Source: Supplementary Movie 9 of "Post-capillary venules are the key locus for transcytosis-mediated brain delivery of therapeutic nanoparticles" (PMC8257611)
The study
The authors use two-photon microscopy through a cranial window over the somatosensory cortex of living mice to follow liposome nanoparticles (about 135-140 nm, carrying antibodies against the transferrin receptor) in the blood, at the vessel wall and in the brain, and compare types of microvessel.

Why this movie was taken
To look at nanoparticles in the tissue outside vessels without relying on transport across the wall. A short laser burst on the vessel wall (about 2 s, about 1 µm²) temporarily opens it and lets circulating nanoparticles out. Red is nanoparticle fluorescence, probably the Atto 550-labelled version; the caption does not name the label or mouse strain. Left panel ("cap"): capillary. Right panel ("ven"): venule. White lines mark the boundaries of the vessel lumen; nanoparticles also circulate inside the vessels. The printed clock runs from 0 to 80 s over 17 frames, about 5 s apart if evenly spaced. Scale bars 5 µm.

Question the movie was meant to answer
How do nanoparticles placed outside the vessel behave over time, and is this similar or different beside a capillary and beside a venule?

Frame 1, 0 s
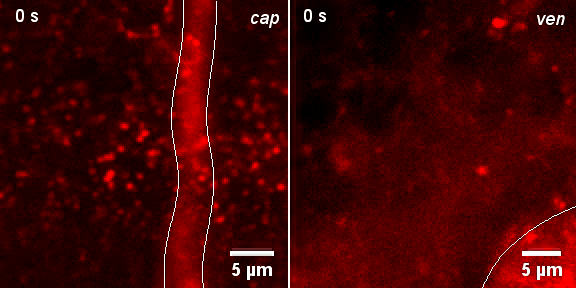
At the blood-brain barrier, endothelial cells sealed by tight junctions normally keep liposomes of this size in the blood, apart from any carried across by transferrin receptor-mediated transcytosis. Outside the endothelium lie basement membrane, pericytes and astrocyte endfeet. Capillary walls are closely apposed to the parenchyma, whereas larger venules can have a perivascular space (PMC10704358). The laser breach bypasses endothelial transport, so the experiment asks what happens next: do particles move through the tissue, stay trapped, or get taken up? Other work puts typical brain extracellular gaps at tens of nanometres, tight for 140 nm particles, though injury could widen them locally.

At the clock's start, nanoparticles already seem to have escaped from the capillary: more than 100 discrete puncta lie on both sides of its roughly 4 µm lumen, some more than 10 µm away, while label also fills the lumen. Beside the venule, the tissue holds far fewer clear puncta: a pair just outside the wall, one about 10 µm away, and a bright cluster of several about 25 µm away, over a diffuse haze that may be out-of-focus or unresolved label. This difference may reflect how much leaked rather than vessel type. Puncta could be single liposomes, clusters, particles inside cells or, in part, autofluorescence, and one frame cannot show whether they are mobile.

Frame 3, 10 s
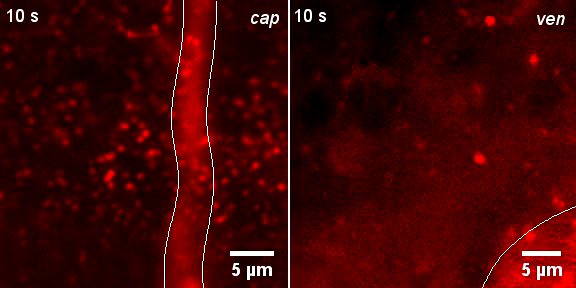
Nanoparticles beside the two vessels already behave differently: those around the capillary stay trapped, while some beside the venule move. Around the capillary, the puncta keep their arrangement on both sides of the lumen over 10 s, typically shifting no more than about 0.1 µm. This fits liposomes wedged in narrow extracellular gaps, bound to cells or matrix, or already taken up; the images cannot separate these.

Beside the venule, the bright punctum about 10 µm from the wall shifts about 1.5 µm, more of it in the second 5 s. About 25 µm out, the cluster loosens: its brightest member shifts about 1 µm, and a fainter one appears to travel about 1.5 µm the same way between 5 and 10 s, as if both were carried by local fluid or by a cell. Another faint punctum moves about 0.5 µm in a different direction, so tissue drift alone is unlikely. A bright punctum also appears between 5 and 10 s, probably entering the focal plane. The pair against the wall barely moves.

A free 140 nm particle in water would typically spread about 10 µm in 10 s, so these movers are probably hindered, even if a more open perivascular space or a cell lets them move at all.

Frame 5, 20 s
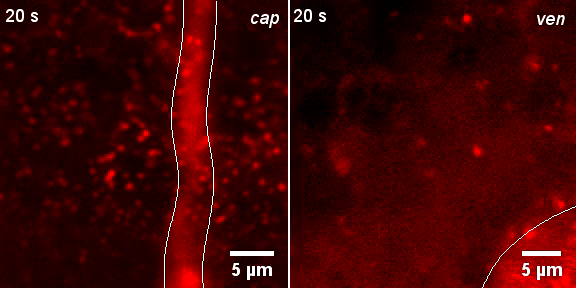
Some nanoparticles beside the venule now travel farther, and partly in company, while those around the capillary stay locked in place. The farthest bright punctum covers about 3 µm in the same direction over both 5 s steps. A fainter companion from the same loosening cluster appears to move about 2 µm the same way in the first step, then slows. The large punctum nearer the vessel moves only about 1 µm, mostly in the first step, and a third shifts about 0.8 µm in roughly the opposite direction before dimming and blurring, probably as it leaves the focal plane. Because neighbours differ in direction and distance, tissue drift cannot explain the motion.

The shared run suggests local fluid movement or carriage within a cell, though chance agreement of hindered random steps is still possible. The label at the venule wall hardly moves, so venular mobility is not universal; adhesion to basement membrane or wall cells could hold it.

The capillary clusters keep their arrangement, now for 20 s, which strengthens the case for confinement, binding or uptake without separating these. Inside the capillary, a bright mass starts to build at one end of the segment by 15 s and is strong by 20 s, so nanoparticle-rich material is collecting there, perhaps because the injury has disturbed flow.

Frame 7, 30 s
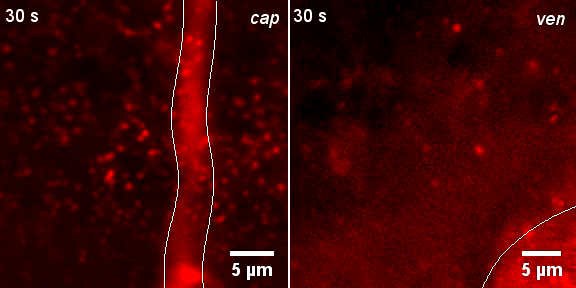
Beside the venule, the nanoparticles move fitfully, as expected if they are hindered rather than swept along together. The farthest bright punctum travels about 1.4 µm in the first 5 s, turning somewhat, then only about 0.3 µm, which weakens the case for steady flow. The large punctum nearer the vessel almost stops. Farther along the same side, a small punctum moves about 1.4 µm away from the wall while a fainter neighbour shifts about half as far the opposite way, closing their gap from roughly 3 to 1.5 µm. Such opposing paths fit random motion in a heterogeneous space, with temporary trapping or binding, although carriage within cells is still possible. The label at the wall stays put.

The capillary clusters keep their arrangement for a third 10 s interval. Within the capillary, several bright spots also persist and the mass at one end of the segment fills in with a sharp edge. Freely flowing blood should blur or clear such features, so flow there may be slow or stalled after the injury. The spots could then be liposomes held on endothelium, perhaps through transferrin receptors, or simply particles that are no longer being washed away.

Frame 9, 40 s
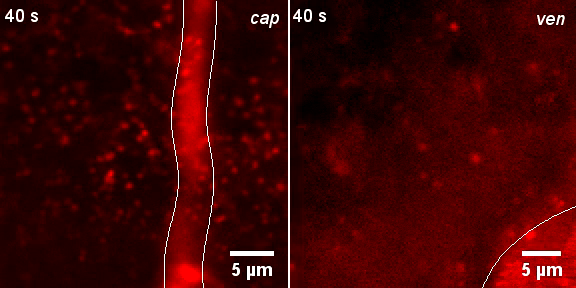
Nanoparticles beside the venule keep moving independently, including in depth, while those outside the capillary remain fixed. The large venular punctum starts moving again after nearly stopping, covering about 0.5-0.6 µm in each 5 s step toward the vessel, while two neighbours a few micrometres away shift less than 0.5 µm. The farthest bright punctum also moves only about 0.5 µm. This stop-and-go behaviour fits hindered diffusion with transient binding or trapping better than steady flow, although slow movement inside a cell could look similar.

The pair that had drawn together shifts about 1 µm away from the wall, then fades to a faint haze. Other puncta dim while two faint ones appear, so particles are probably crossing the focal plane; a small focus shift could contribute. The label at the venule wall jostles slightly but stays there.

The capillary array holds its pattern at 40 s. Several spots in the lumen also hold, as adhesion to endothelium or stalled flow would allow, while one stretch of lumen brightens and the next dims slightly. Such a slow, segmental change adds to the suspicion that the capillary is not flowing freely.

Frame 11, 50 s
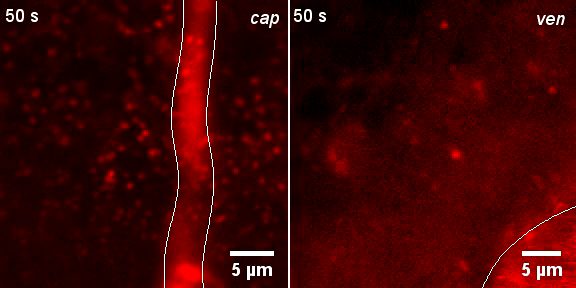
The nanoparticles beside the venule regain mobility. The large punctum, which had been creeping toward the vessel, reverses and travels about 2.6 µm, ending roughly 2 µm farther from it and covering about 1.3 µm in each 5 s step. The farthest bright punctum also resumes, moving about 0.6-0.7 µm per step. A fainter neighbour of the large one shifts about 1 µm in broadly the same direction as it fades. Two dim puncta a few micrometres away, and the label against the wall, barely move, so whole-tissue drift is unlikely.

The reversal argues against one steady outward flow and fits hindered motion with temporary trapping, but the straight, shared steps leave room for brief local fluid movement. Cell carriage remains possible. Puncta also appear near the wall and farther out at 45 s; the outer one may be the pair that faded, now about 1 µm or more farther out and still moving away. The one near the wall is replaced by faint smears at 50 s, probably because particles moved laterally or through the focal plane.

The array outside the capillary remains fixed at 50 s, so its particles show no comparable release from confinement or binding. Inside the capillary, one stretch of lumen brightens further beside a darker one, as it might if contents were redistributing in a slowed or stalled vessel.

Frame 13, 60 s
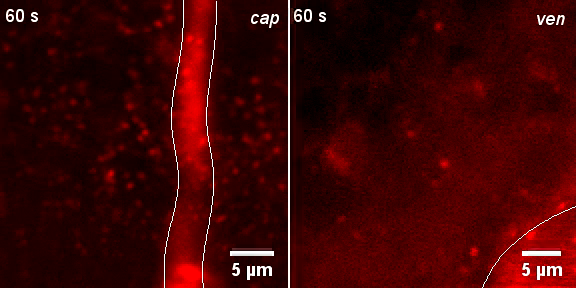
Beside the venule, two nanoparticles now travel roughly along the wall. The large punctum turns from its outward path and covers about 1.5 µm in the first 5 s, then slows to about 0.4 µm. A bright punctum appears about 2 µm outside the wall at 55 s and most likely moves about 2 µm in a similar direction by 60 s. A neighbour about 4 µm from it dims but stays in place, which supports that identification and shows a held particle close to a moving one.

This shared direction could reflect a perivascular channel or brief fluid movement, but two short tracks cannot establish flow. A dim particle within about 4 µm of the large punctum barely moves, so tissue drift is unlikely and local trapping or binding probably persists. The farthest bright punctum shifts only about 0.8 µm over 10 s, and label at the wall stays put. Elsewhere, one punctum sharpens and another fades, probably crossing the focal plane.

The capillary array, including several spots in the lumen, remains fixed at 60 s, so its extravasated particles still appear confined, bound or internalised.

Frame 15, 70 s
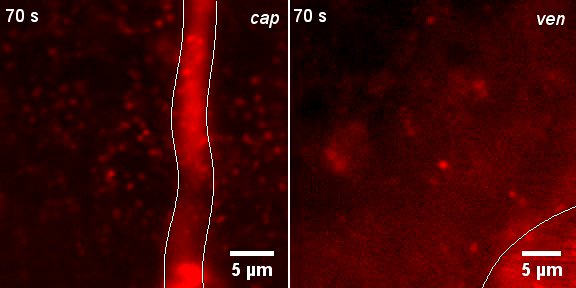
Beside the venule, the nanoparticles show free and held behaviour side by side. About 4-5 µm outside the wall, two puncta roughly 1-1.5 µm apart shift together along it, each covering about 0.8 µm between 65 and 70 s with their spacing roughly kept. The leading one had already moved about 0.8 µm the same way in the previous step. They could be carried by slow local fluid or ride on one moving cell or structure, and the repeated step makes chance less likely. General flow is unlikely: the large punctum, which had been travelling along the wall, now only jiggles about 0.4 µm out and back, and the bright one about 3 µm from the wall stalls and dims. The farthest bright punctum moves about 0.4 µm, then roughly 1 µm, still away from the vessel.

The spots against the venule wall, steady in position although varying in brightness until now, fade into haze by 70 s. Detachment is one explanation, but movement in depth or a small focus shift could do the same.

Outside the capillary, the array holds its positions at 70 s, so the particles still appear confined, bound or internalised.

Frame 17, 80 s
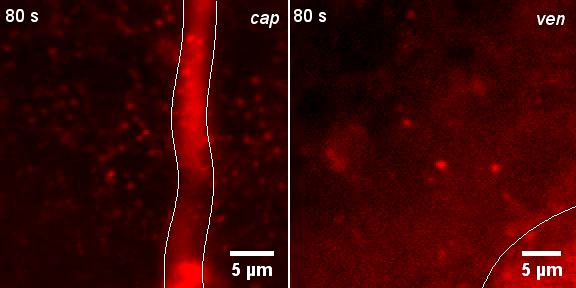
The nanoparticles end the recording with some still moving beside the venule and the array still held beside the capillary. The farthest venular punctum speeds up, moving about 1 µm and then 1.5 µm farther from the vessel, while the large punctum stays nearly parked, shifting no more than about 0.3 µm per step. This farthest punctum's path is now too straight for simple random wandering, so slow local fluid movement or carriage within a cell, broken by pauses, fits it better; the parked one still suggests trapping or binding. A bright punctum appears about 9 µm from the wall at 80 s, probably entering the focal plane. Farther out, beyond the large punctum, a faint one sharpens and moves about 1.3 µm away from the vessel. The loose pair fades, its leading member drifting only about 0.5 µm per step.

The label at the venule wall brightens again in place at 75 s and partly dims at 80 s, so focus or depth explains its fading better than detachment.

The capillary array keeps its pattern for the full 80 s, although its puncta have dimmed to less than half their starting contrast, probably through bleaching or a slow focus change. One vessel of each type cannot separate tighter tissue around capillaries from differences in laser injury, leak size or blood flow.

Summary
Endothelial tight junctions normally keep liposomes in the blood. A laser breach lets some out, and the surrounding extracellular space, matrix and cells then determine how far they travel. At 0 s many nanoparticles already lie on both sides of the capillary, and fewer discrete ones lie beside the venule. Through 80 s the capillary particles keep the same arrangement, most shifting less than 0.5 µm, as expected if they are wedged in narrow gaps, bound to matrix or cells, or internalised. They dim to less than half their starting contrast, probably through bleaching or a slow focus change.

Beside the venule, particles move fitfully. The farthest bright one ends about 11 µm from its start, moving fastest at 10-25 s and 70-80 s. The large one wanders, nearly stops by 30 s, creeps toward the vessel by 40 s, reverses by 50 s and parks from about 65 s, ending about 5 µm away. Others appear or fade, probably by crossing the focal plane, while label at the venule wall stays in place. Several paths are straighter than random steps would give, so slow local fluid movement or carriage by cells, interrupted by trapping or binding, fits best; hindered diffusion may explain the small jiggles.

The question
The behaviour differs. Nanoparticles beside the capillary stay in place, whereas several beside the venule move by micrometres. Comparing 0, 20, 40, 60 and 80 s shows this: capillary clusters remain recognisable, while the large and farthest venular puncta relocate. Stationary label beside the venule argues against tissue drift, and shows that not every venular particle is free.

The movie clearly shows the difference between these two sites, but only partly answers whether vessel type causes it. There is one vessel of each type, and leak size, injury and blood flow may differ. Binding, uptake and confinement cannot be separated.

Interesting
1. The farthest mobile venular particle starts roughly 25 µm from the marked wall and ends roughly 31 µm away. That seems far for a narrow perivascular sleeve, weakening my earlier suggestion unless the plane runs along a wider space or near the brain surface. The distance to the wall in view is fairly certain, the compartment is not. Labelling astrocyte endfeet and imaging in depth would test it.

2. Venular motion is persistent. The farthest particle's 11 µm displacement takes up nearly 90% of its path, and the three particles followed best from 40 to 80 s end about 2-4 µm farther from the lumen. A few nearby particles also step the same way together. This suggests slow fluid movement or carriage by cells, at about 0.1-0.4 µm/s while moving; confidence is moderate in the persistence, low in the cause. Faster three-dimensional tracking of many particles, with heartbeat recorded and after cardiac arrest, would separate flow from diffusion.

3. At one end of the capillary segment, luminal signal rises from 15 s, is strong by 25 s and persists to 80 s as a compact, sharp-edged mass. Between about 25 and 60 s one stretch of lumen brightens while its neighbour darkens. Nanoparticles may be collecting on a laser-induced clot, an adherent leukocyte or endothelium, in a capillary whose flow has slowed or stalled; confidence in the accumulation is high, in its cause low. If flow has stopped, lost pulsation could itself help keep the tissue particles still. Platelet and leukocyte labels with line-scan flow measurements could distinguish these.

